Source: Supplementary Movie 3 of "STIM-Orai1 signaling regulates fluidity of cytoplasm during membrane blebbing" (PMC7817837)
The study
The authors film live DLD1 human colorectal carcinoma cells, which form blebs (rounded protrusions of the plasma membrane that expand and then retract), and ask how the state of the cytoplasm is controlled during this cycle.

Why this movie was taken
It is a basic description of calcium in untreated blebbing cells; no drug treatment is stated. The cell expresses the cytoplasmic calcium sensor GCaMP6s (green, brighter when calcium rises) and is live-stained with NucBlue (blue, nucleus). Green is a single-intensity signal, so cell thickness and sensor amount can also affect brightness. One panel shows part of one cell by confocal fluorescence microscopy. Frames are stated to be every 2 s; the printed counter runs from 0000 to 42 with no unit (probably seconds, but this does not fit the file's 38 frames at 2 s each). Scale bar 2 µm.

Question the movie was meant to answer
How is the calcium signal distributed between blebs and the rest of the cytoplasm, and does it change over the bleb cycle?

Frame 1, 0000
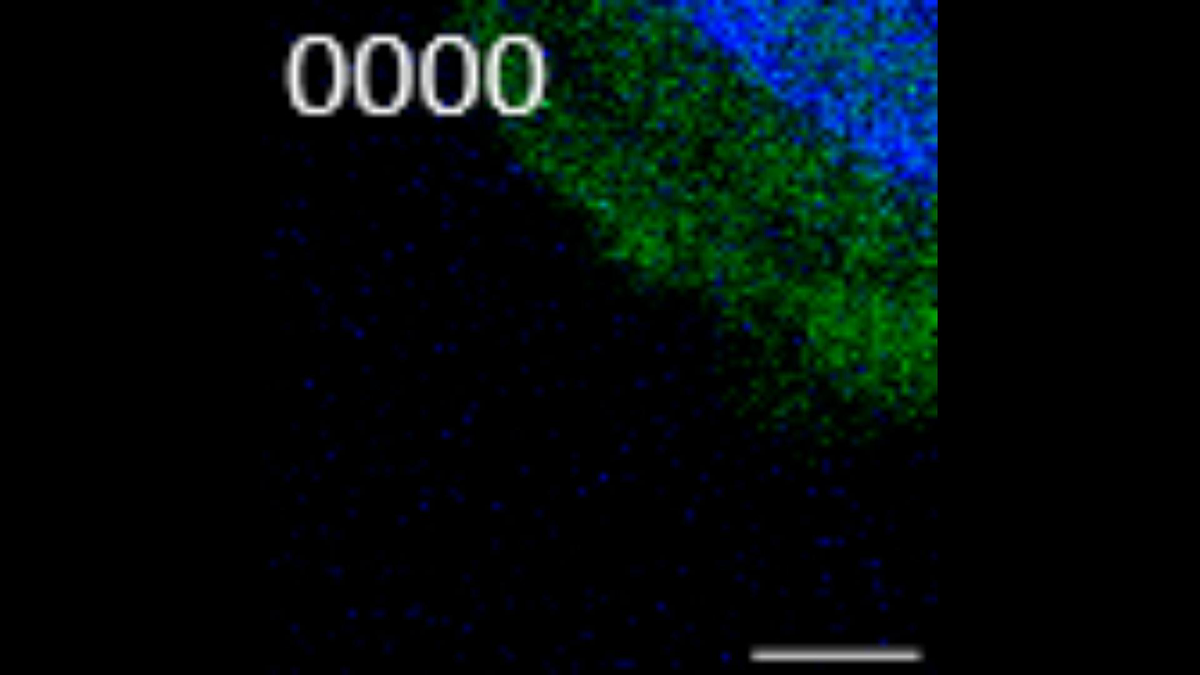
This DLD1 carcinoma cell keeps an actomyosin cortex pulling on its plasma membrane, and that tension squeezes the cytoplasm. In blebbing cells generally, where the cortex tears or the membrane detaches from it, pressure drives cytosol outward and inflates a bleb within seconds. Actin, ezrin and myosin II then reassemble under the bare membrane and pull it back, usually over a minute or so. Calcium could act in this cycle, since it can drive myosin activation through calmodulin and myosin light-chain kinase and can alter actin organisation. GCaMP6s, whose fluorescence rises when calcium binds its calmodulin domain, will test whether a bleb holds the same calcium as the cell body and whether that changes between expansion and retraction.

For now the cell has no large bleb along the edge in view. Sensor-filled cytoplasm forms a band a few micrometres wide between the NucBlue-stained nucleus and a mostly smooth margin. GCaMP6s is dim and grainy, consistent with low resting calcium, with modestly brighter patches near the margin that could reflect either calcium or local thickness and sensor amount. Beyond one of them lies a fainter, blurred fringe, possibly a small or retracting bleb partly out of focus; one frame cannot decide.

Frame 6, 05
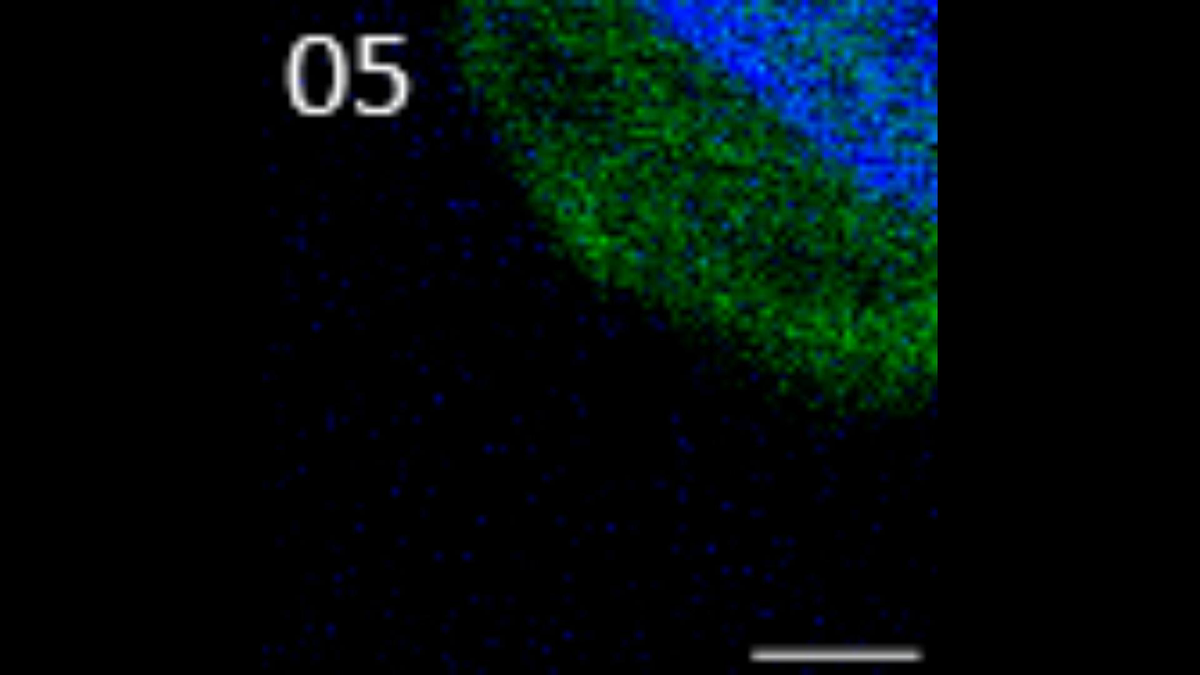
The cell is probably finishing a small retraction and evening out its surface, with no new bleb inflating. The faint fringe beyond the brighter marginal patch thins over the first few counts and is essentially gone by 05, and the shallow indentation beside it fills in to leave a more continuous, rounded contour. This favours the earlier guess of a retracting bleb, in which a rebuilt actomyosin cortex would draw membrane and cytosol back, although a bleb slipping out of the confocal plane would look similar.

The neighbouring margin and the nuclear edge both move outward by a few tenths of a micrometre, so the cytoplasmic band between them keeps roughly its width. That suggests the cell body shifting or turning as cortical tension rebalances, or slight drift, rather than local inflation.

GCaMP6s shows no clear rise as the fringe disappears. The outer cytoplasm stays modestly brighter than the interior, so calcium seems steady here, at least within the noise.

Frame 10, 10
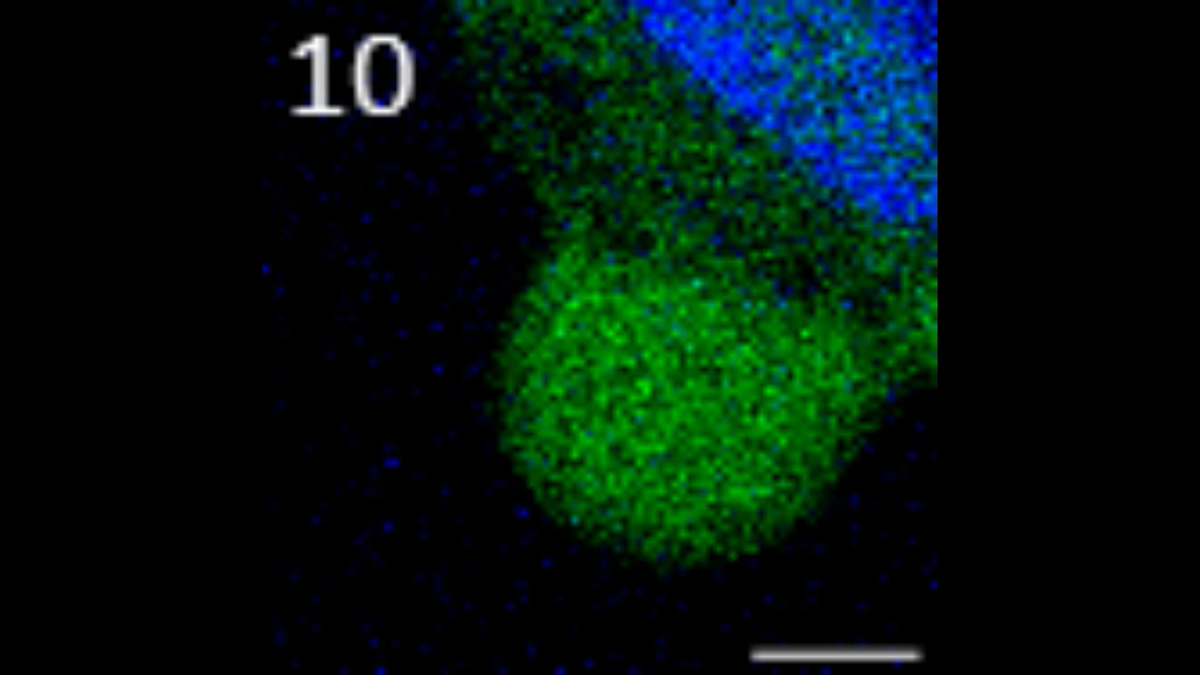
The cell inflates a new bleb: the cortex has probably torn or lost its grip on the membrane, so pressurised cytosol pours out. A small shoulder appears at 06, bulges by 07, and by 10 is a rounded bleb about 4 µm across, with notches where attached cortex probably still holds its base. Beside the bleb, the margin pulls in slightly while the nuclear edge edges outward, narrowing the cytoplasm between them, as expected if the contracting body is feeding the bleb.

GCaMP6s begins near the brightness of the margin, then rises almost evenly through the bleb by 09 and 10, while cytoplasm behind it stays dim or dims slightly. This suggests that calcium rises locally during expansion. Other work on DLD1 cells links bleb expansion to store-operated entry of external calcium [PMC13083957], but no source is visible here. Organelle-free cytosol would also hold more sensor per volume, and a taller bleb could fill the optical section better, so part of the contrast may not be calcium.

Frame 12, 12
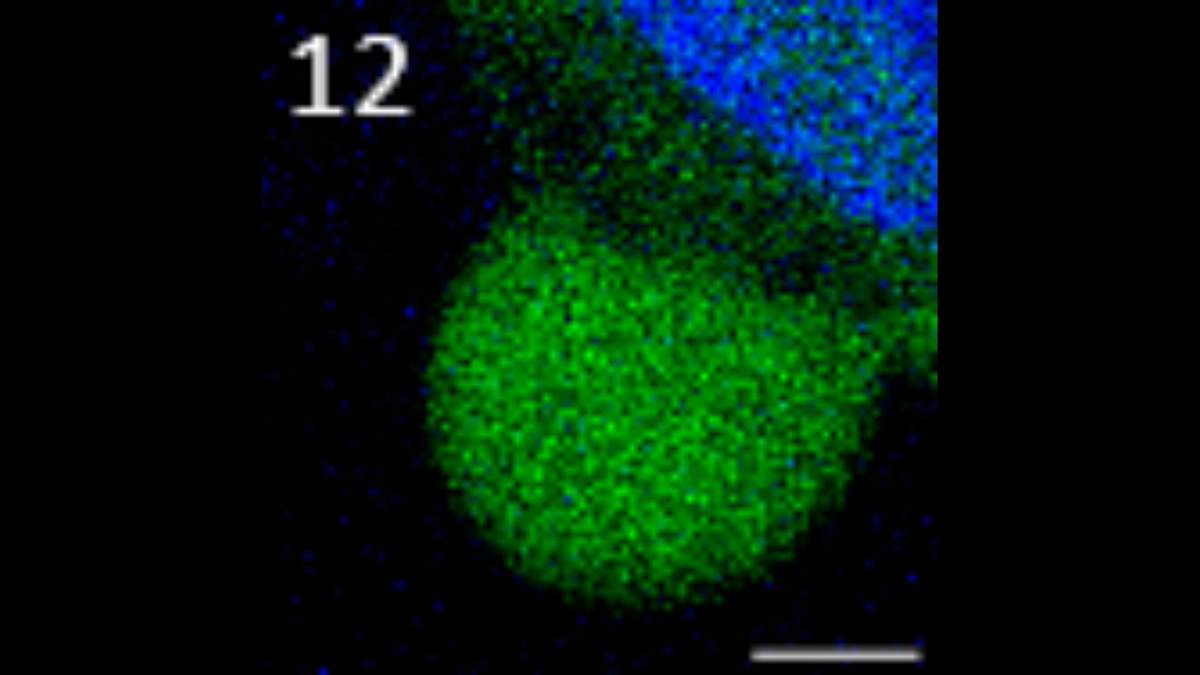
The bleb is still expanding, now more sideways than outward, which suggests that membrane is peeling off the cortex along one side of its base. That flank advances about 0.9 µm and its notch creeps along the cell margin, while the tip gains only about 0.5 µm, most of it by 11. The opposite notch sharpens but barely moves, so attachment there probably holds. The bleb is now over 5 µm wide, and the nucleus edges further toward it, consistent with contractile pressure pushing the cell's contents that way.

GCaMP6s brightens a little more throughout the bleb, while the cytoplasm behind stays dim, with a sharp boundary at the base. Calcium and sensor should diffuse across a few micrometres within about a second, so the evenness cannot locate a source. The persistent step implies sustained calcium entry, restricted exchange through the old cortex, or sensor-excluding organelles left behind; the continued rise favours some calcium contribution without proving it.

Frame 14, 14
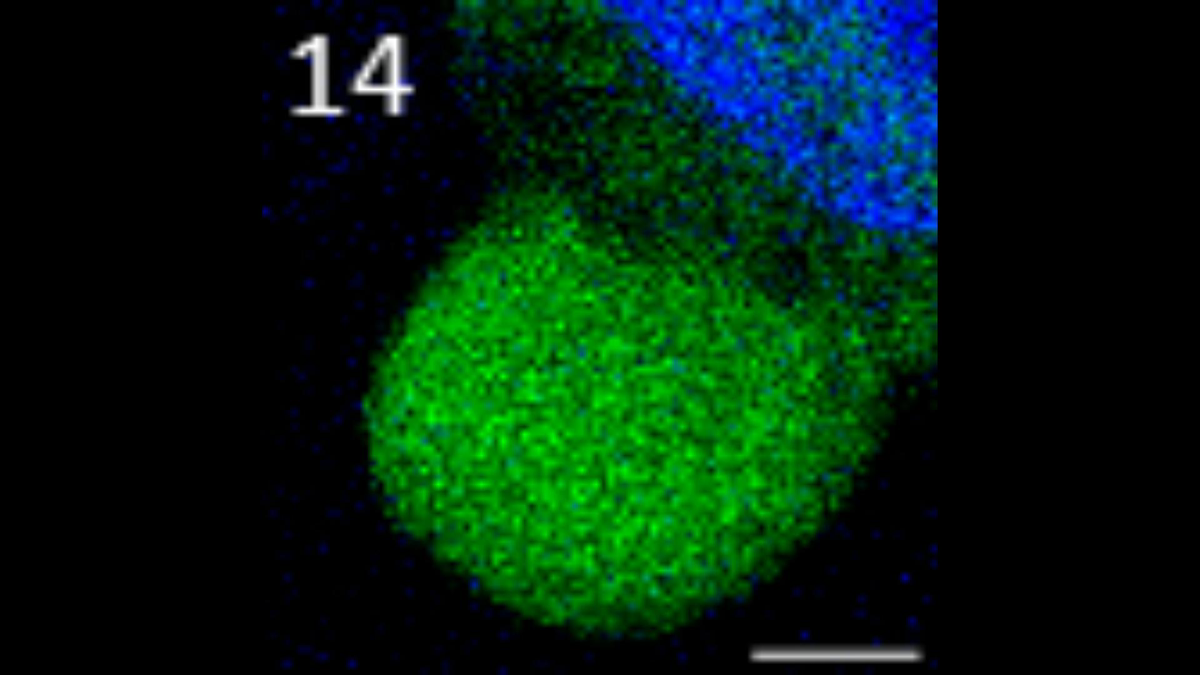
The bleb keeps inflating, but lopsidedly, so pressure is still driving cytosol in while some of its wall yields more than the rest. The flank that was spreading moves out steadily by about 0.8 µm, while the tip gains roughly half that. The opposite side hardly advances and flattens. The base on the growing side creeps only slightly, so this step probably relies less on peeling at the neck and more on already detached membrane unfolding or being drawn in from the cell surface. The stiffer flank may be regaining actin cortex, but no actin is labelled here, and a tilt through the confocal plane could also flatten it.

GCaMP6s rises by about another tenth across most of the bleb, while the cell-body cytoplasm stays dim. The exception is the basal corner beside the less mobile flank, which looks dimmer, perhaps because the bleb thins there or exchanges with lower-calcium cytoplasm. The signal over the nucleus stays flat, so the climb is not a change in illumination or detection. Calcium is a likely contributor, but some proteins also collect in growing blebs of these cells, as GFP-Mena does [PMC13083957], so the climb alone does not separate calcium from sensor amount. Retraction has not begun.

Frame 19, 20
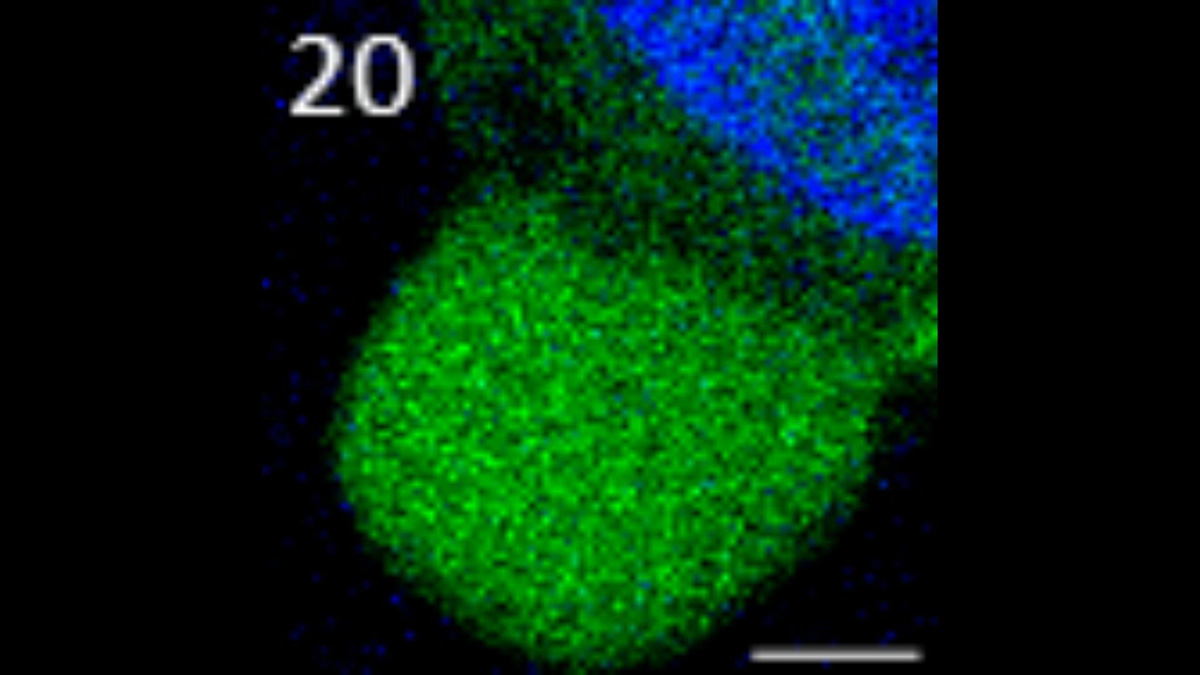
The bleb reaches nearly full size: pressure inside the cell is now almost balanced by membrane tension and whatever cortex has rebuilt. The spreading flank and tip each gain about 0.4 µm, mostly by 18, then barely move, leaving a bleb over 6 µm wide, although the tip now reaches the edge of the imaged area and a little growth there could be missed. The opposite flank makes no clear advance and straightens, with a sharper notch at its base. This fits local cortex regrowth or firmer attachment, though neither is labelled. The nucleus edges only slightly toward the bleb, so little bulk push remains.

GCaMP6s stops climbing and holds high through the plateau, so if calcium drove the rise, entry and removal now roughly balance. The dim basal corner brightens a little but stays about a third dimmer than the bleb's centre, so a lower-signal pocket persists there, and the cell margin just beyond the sharper notch brightens from about 17. Calcium may be leaking into the neighbouring cortical cytoplasm, or that region may have thickened or entered focus. The perinuclear cytoplasm stays much dimmer, so the step at the base persists after fast inflation ends. Retraction is not yet visible.

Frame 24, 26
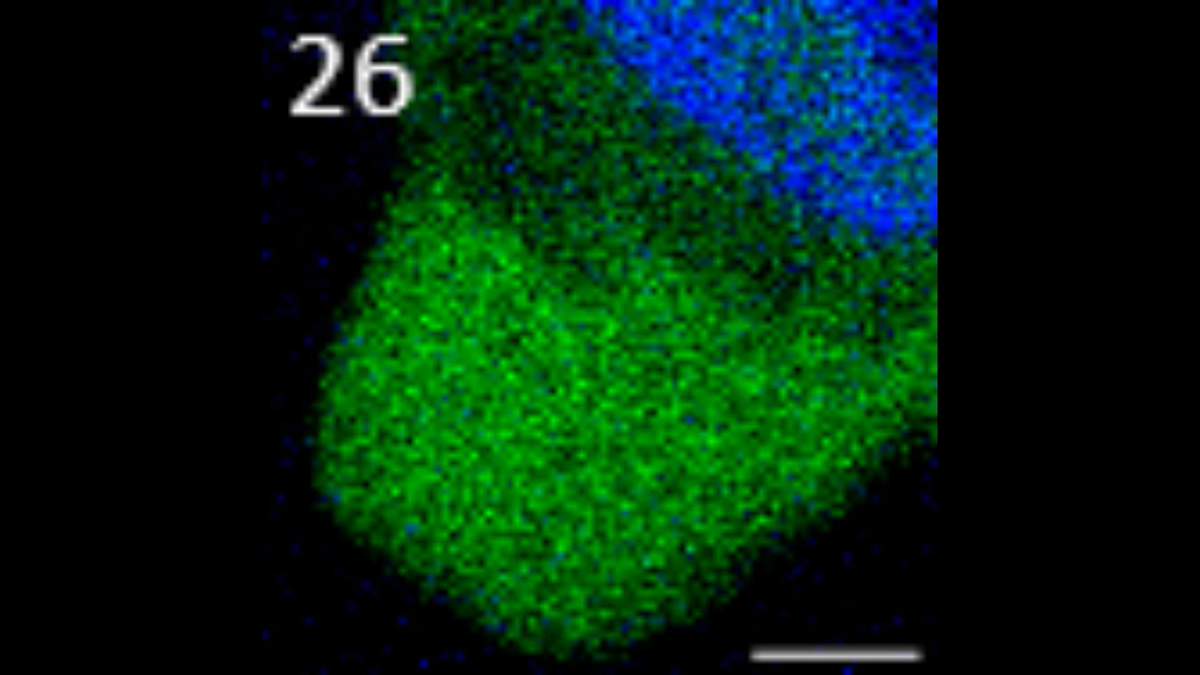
The bleb passes from inflation to what looks like the start of retraction, with a rebuilding actomyosin cortex probably taking over the load. The tip stops advancing and slips back about 0.1–0.2 µm, close to the edge blur, while the rounded wall becomes angular with straighter flanks. Fluid pressure alone would keep bare membrane rounded, so straight walls suggest uneven cortex tension, though neither actin nor myosin is labelled.

The neck also opens. The cell margin beside the once-spreading flank moves out by roughly half a micrometre from about 22, and the opposite notch fills in, mostly by 26. That weakens my earlier suggestion of firmer attachment there: the base probably yielded, or cytosol flowed back into the neighbouring margin; a focus shift could contribute.

GCaMP6s is already falling, by about a tenth in the bleb interior and nearer a fifth toward the tip. The decline starts by about 21–22, around when the tip stalls, and includes the once-spreading flank although that wall still creeps outward. Calcium is therefore probably declining before retraction is well under way, as entry weakens or the wider neck lets bleb and body exchange. Signal over the nucleus stays constant, which argues against bleaching; a tilting wall could add to the fall at the tip. The step at the base softens on the notch side and the perinuclear cytoplasm brightens slightly, but the bleb remains about twice as bright.

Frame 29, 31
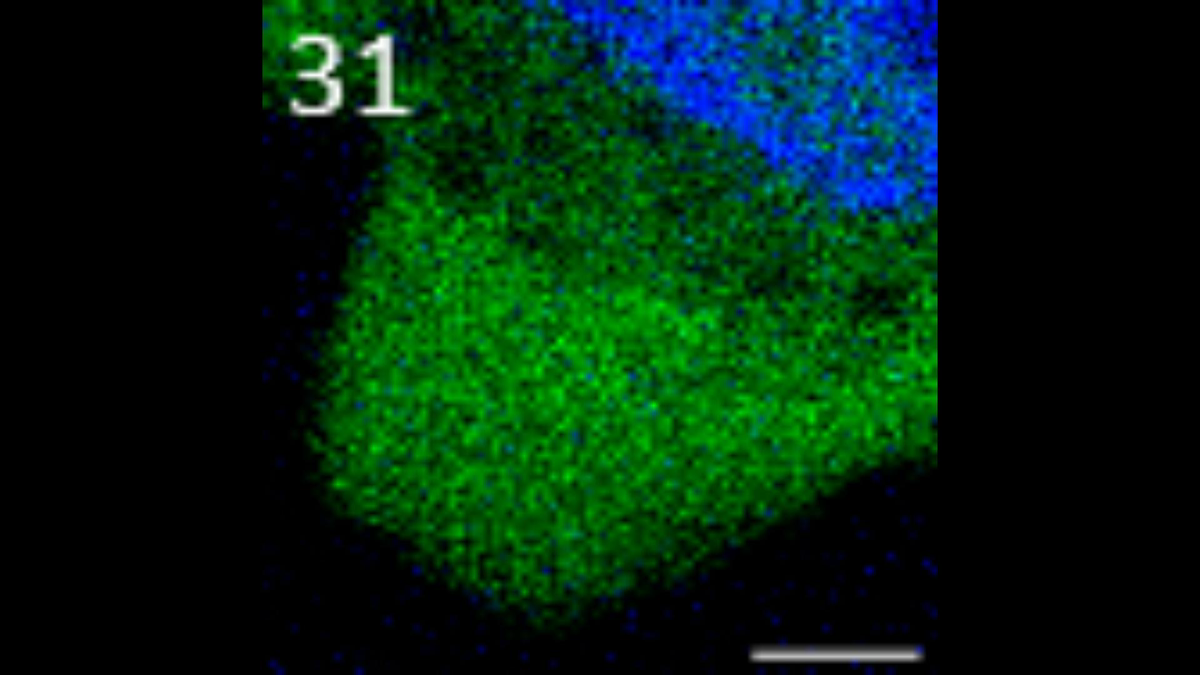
The bleb is now retracting slowly, probably as rebuilt cortex contracts and returns cytosol to the cell body. Its tip withdraws about 0.6 µm, spread over the interval, and narrows to a blunt point between straight flanks; the flank opposite the once-spreading one draws in by about 0.3 µm, while the once-spreading flank stays put. The adjoining cell margin moves out about 0.3 µm, so the bleb is also merging into a wider base. The nucleus backs away by only about 0.2 µm, a third of the tip's movement, which could reflect returning fluid refilling the space behind. A shift of the whole cell could contribute, but the stationary flank and outward-moving margin argue against simple drift.

GCaMP6s dims further, by roughly a tenth in the bleb and most clearly toward the tip, and the step at the base blurs as the cytoplasm behind brightens by a similar fraction. Calcium is probably being cleared and mixing with the cell body, though a thinning tip would also dim. Small dark spots near the nucleus are probably sensor-excluding organelles, supporting their part in the perinuclear dimness.

From 29, sensor-filled cytoplasm appears farther along the margin, possibly another bleb.

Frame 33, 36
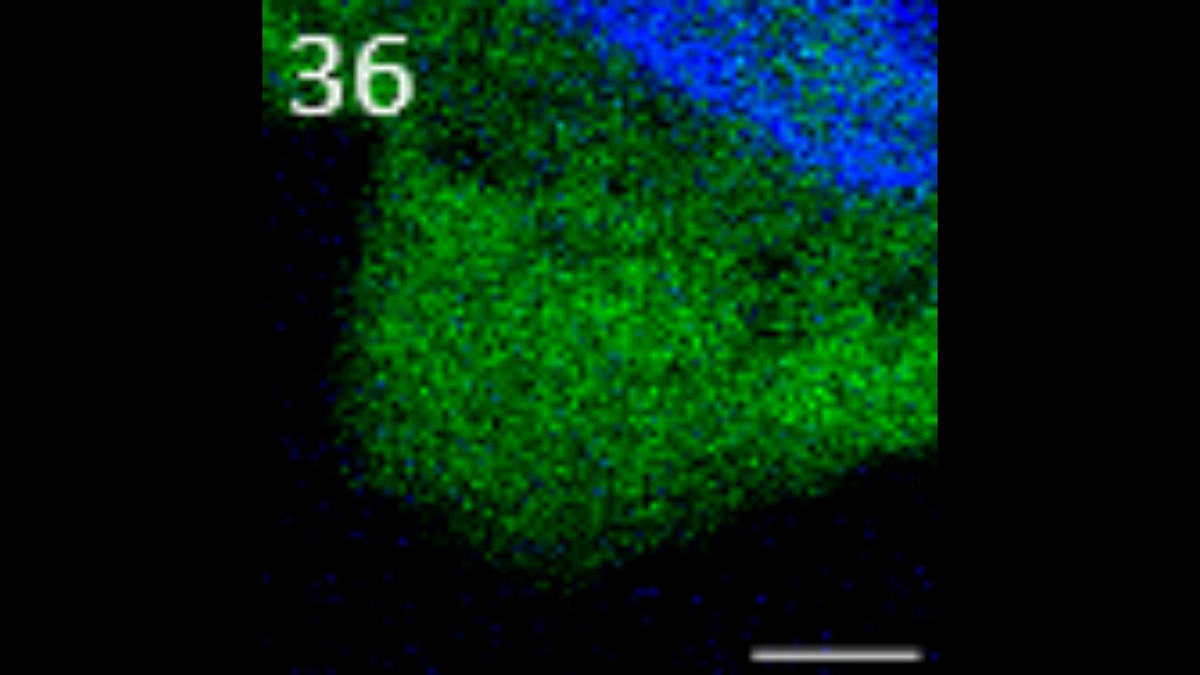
The bleb now retracts along both walls, which suggests that contractile cortex has rebuilt around most of it. Its tip withdraws another 0.6 µm or so, and the once-spreading flank, which had stayed put, follows by about 0.5 µm, mostly after 34. The adjoining margins barely move, so the bleb is shrinking into a broad base rather than drifting with the whole cell. The nucleus backs away by only about 0.2 µm, as if returning cytosol refills the space behind, though cell movement could contribute.

GCaMP6s fades further at the tip and rim, while the strongest signal lies nearer the base. The base beside the opposite flank brightens by roughly a third as the bleb's centre dims. Calcium is probably being cleared while bleb cytosol mixes with the body, but a thinning rim and a thicker base would also produce this gradient. A general rise in calcium is therefore not evident during this stage of retraction. The dark patches near the nucleus shift and sharpen, consistent with organelles moving through the section.

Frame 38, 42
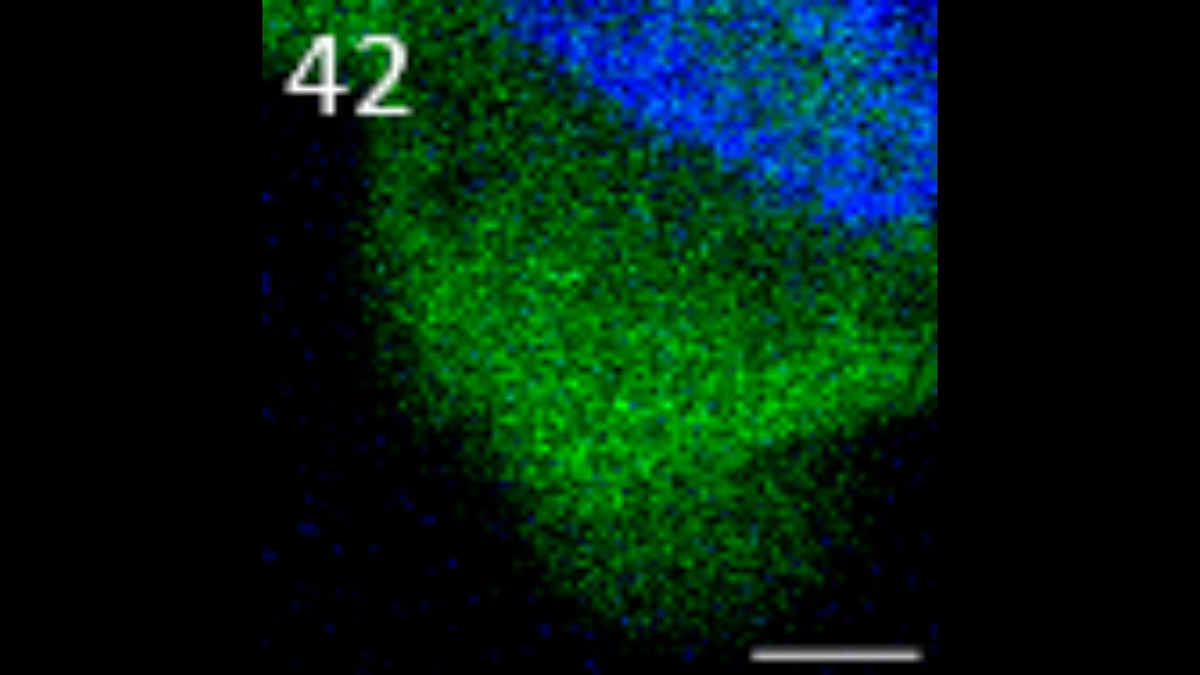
The cell pulls in much of the old bleb and, by 42, pushes out a new one beside its former tip. The once-spreading flank withdraws steadily by about 1 µm. The adjoining margin on the other side moves inward by about 0.5 µm, and the nucleus shifts toward the bleb by a similar amount, mostly from 37 to 39, reversing its earlier retreat. Most of this precedes the new bulge, which is only a faint fringe at 40 and about 1 µm long by 42. Contraction probably raised local pressure until membrane gave way at a weak or newly detached patch, although rotation or a focus change could contribute.

GCaMP6s stops falling at about 37 and climbs again by some 15% in a band near the margin, while the cytoplasm around the nucleus dims, so the step between them sharpens just before the membrane gives way. Calcium may be rising again, or contraction may be packing organelle-poor cytosol into the section. Signal over the nucleus stays flat, so detection did not change. The new bleb itself starts dim and blurred, like the first bleb's less-bright start, which suggests that strong signal is not automatic in organelle-free cytosol. The bleb may not yet fill the optical section, however, and cytosol entering from the bright band should carry its calcium along. The movie ends before we can see whether this bleb brightens too.

